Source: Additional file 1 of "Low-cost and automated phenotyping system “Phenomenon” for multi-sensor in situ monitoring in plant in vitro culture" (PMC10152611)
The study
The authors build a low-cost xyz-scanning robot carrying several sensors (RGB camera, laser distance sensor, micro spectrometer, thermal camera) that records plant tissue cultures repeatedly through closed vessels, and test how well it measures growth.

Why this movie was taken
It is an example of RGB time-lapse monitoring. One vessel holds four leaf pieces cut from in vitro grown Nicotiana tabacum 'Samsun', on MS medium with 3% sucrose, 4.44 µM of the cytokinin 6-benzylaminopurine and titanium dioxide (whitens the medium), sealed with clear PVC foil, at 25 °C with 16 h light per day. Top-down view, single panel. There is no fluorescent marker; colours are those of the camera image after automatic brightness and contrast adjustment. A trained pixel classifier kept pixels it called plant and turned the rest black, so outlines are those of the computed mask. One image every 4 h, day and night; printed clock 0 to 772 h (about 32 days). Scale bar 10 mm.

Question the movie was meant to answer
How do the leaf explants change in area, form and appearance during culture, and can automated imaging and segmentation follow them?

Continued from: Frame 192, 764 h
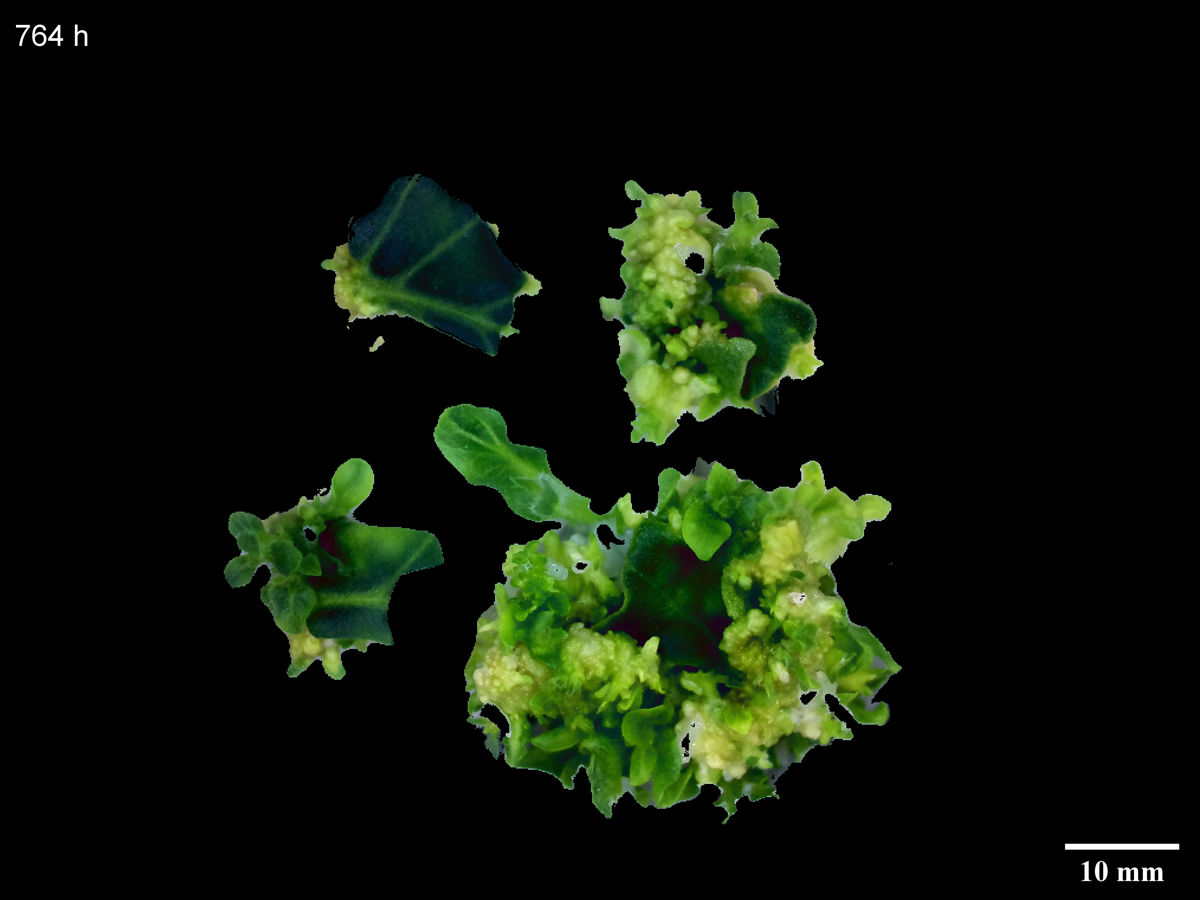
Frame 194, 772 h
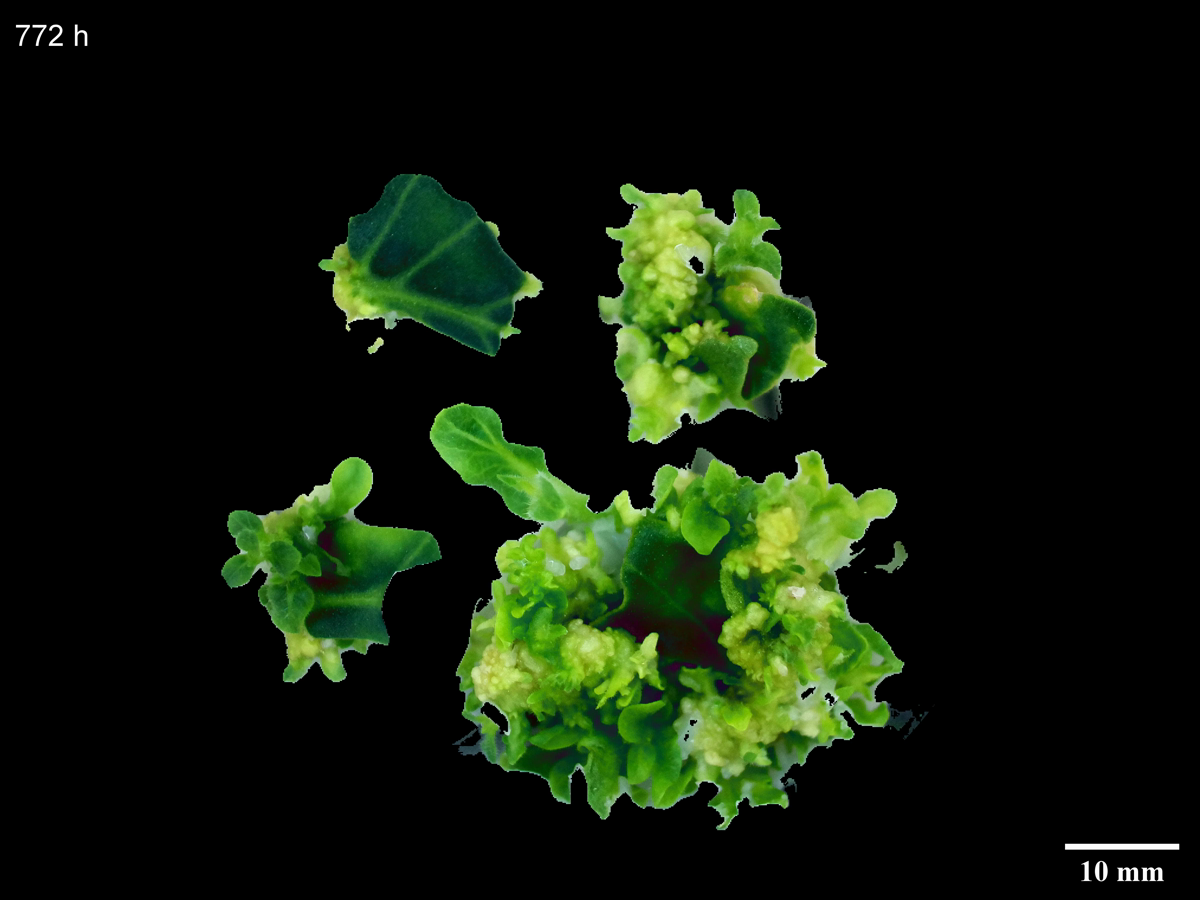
The regenerating tissue is still growing at the last time point, but 8 h adds little. In the lower-right explant, the young leaves at the upper right corner, the left-hand margin and the lower-edge tips each reach outward by roughly 0.5–1 mm, consistent with continued cell expansion. The long leaf barely moves, even though these hours span the end of a dark period, so its earlier nightly swings have nearly stopped. Filled holes and dim detached fragments around this piece coincide with a brighter image and are mostly segmentation, not new tissue. The lower-left old blade's margin creeps inward by a further half millimetre or less, so its curling is slowing.

The brighter, light-period image turns the upper-left blade green again, while the old lower-right blade stays dark beneath its overhanging outgrowths. Image brightness alone therefore cannot explain that patch; shade, pigment or browning remain possible.

By 772 h, leaf-like organs are evident on three explants. The upper-left piece has modest callus, a pale outgrowth at its far blade corner and a green, finger-like projection 1–2 mm long that may be a primordium but has no blade. Identical medium thus gives very different outcomes, probably reflecting local differences in auxin, wounding, vein content or contact with the medium.

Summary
Each cut piece of tobacco leaf lives on sucrose from the medium and responds to a cytokinin supply, with any auxin presumably coming from its own tissue. The blades first enlarged, to about 1.5–2 times their starting projected area by 100 h, probably mainly by turgor-driven cell expansion, then nearly stopped by about 200 h. From then, pale callus-like tissue grew at cut vein ends and later along other edges, which fits renewed cell division at wounds. Growth then accelerated in the lower-right explant, whose projected area doubled in about 120 h between 544 and 660 h.

A greener, rounded tip appeared on the lower-left outgrowth at about 470–485 h and plausible organs by 544 h. By 600–688 h, green lobes with rounded blades and narrow bases made young leaves likely there and in the lower-right explant, and a forked, then three-lobed organ formed on the upper-right one from about 660 h. In petunia leaf discs on benzyladenine alone, shoot primordia are visible within 14 days (PMC13562028); organs here became visible somewhat later. They kept enlarging to 772 h beside persistent callus. The upper-left explant produced only modest callus, a pale corner outgrowth and a green projection 1–2 mm long without a blade. Final projected area was about 12-fold the start in the lower-right explant and about 3–3.5-fold in the others. Most old mesophyll stayed pigmented, though two old blades curled.

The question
The movie answers it partly. It clearly shows the sequence of change: flat cut leaf (0 h), expanded blades with marginal callus and first organs (600 h), and leaf-like organs on three of four explants (688 and 772 h). The mask follows whole explants through this transition, but less reliably once they become pale, raised and overlapping. It hollows out pale callus (the upper-left knob, solid at 544 h, is reduced to fragments by 772 h), drops parts of pale leaves, and includes dim fringe. Two of every six images are dimmer, matching the 8 h dark period, and the mask then loses some tissue, so areas carry a small daily dip. Projected area also misses thickness and falls when a blade curls, as in the lower-left piece. Data are missing from 304 to 340 h; the dim images come 4 h later by the clock afterwards, so either the printed gap length or the light timing shifted. Without manual measurements, accuracy cannot be judged, and shoot apices are never resolved.

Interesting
1. The lower-left explant formed leaves at the cut end of a lateral vein, with little visible callus beforehand, while the main vein end of the same piece, a few millimetres away, made mainly pale callus, as did the thick vein base of the upper-left piece. Shoots may arise more directly where local auxin is lower. This is a tentative idea from few sites; replicated cuts with mapped veins, auxin and cytokinin reporters, and sections of early outgrowths would test it.

2. Dark, reddish patches lie on old blades next to outgrowths in three explants (600–772 h) and persist in bright images. A similar hue shows on the two left blades before any outgrowth, but only in dim dark-period images (for example 284 h), so contrast adjustment can create it in poorly lit tissue. Shade is therefore the likeliest cause, with waterlogging, pigment or browning not excluded. Fixed-exposure imaging, reflectance spectra, pigment extraction and viability staining would separate these.

3. The long leaf moved mainly around the dark period: about 3.5 mm over 688–700 h, 3.8 mm over 712–728 h and 2.3 mm over 736–752 h, against 0.2–1.1 mm in each following light spell, before almost stopping. Tobacco seedling leaves grow faster at night than by day (PMC3573902), so daily growth or leaf movement is plausible, though masking also changes with the light. The lower-left old blade, by contrast, curled continuously from about 720 h, its margin retreating some 7 mm by 772 h. Side views or depth scans under constant imaging light would test both.

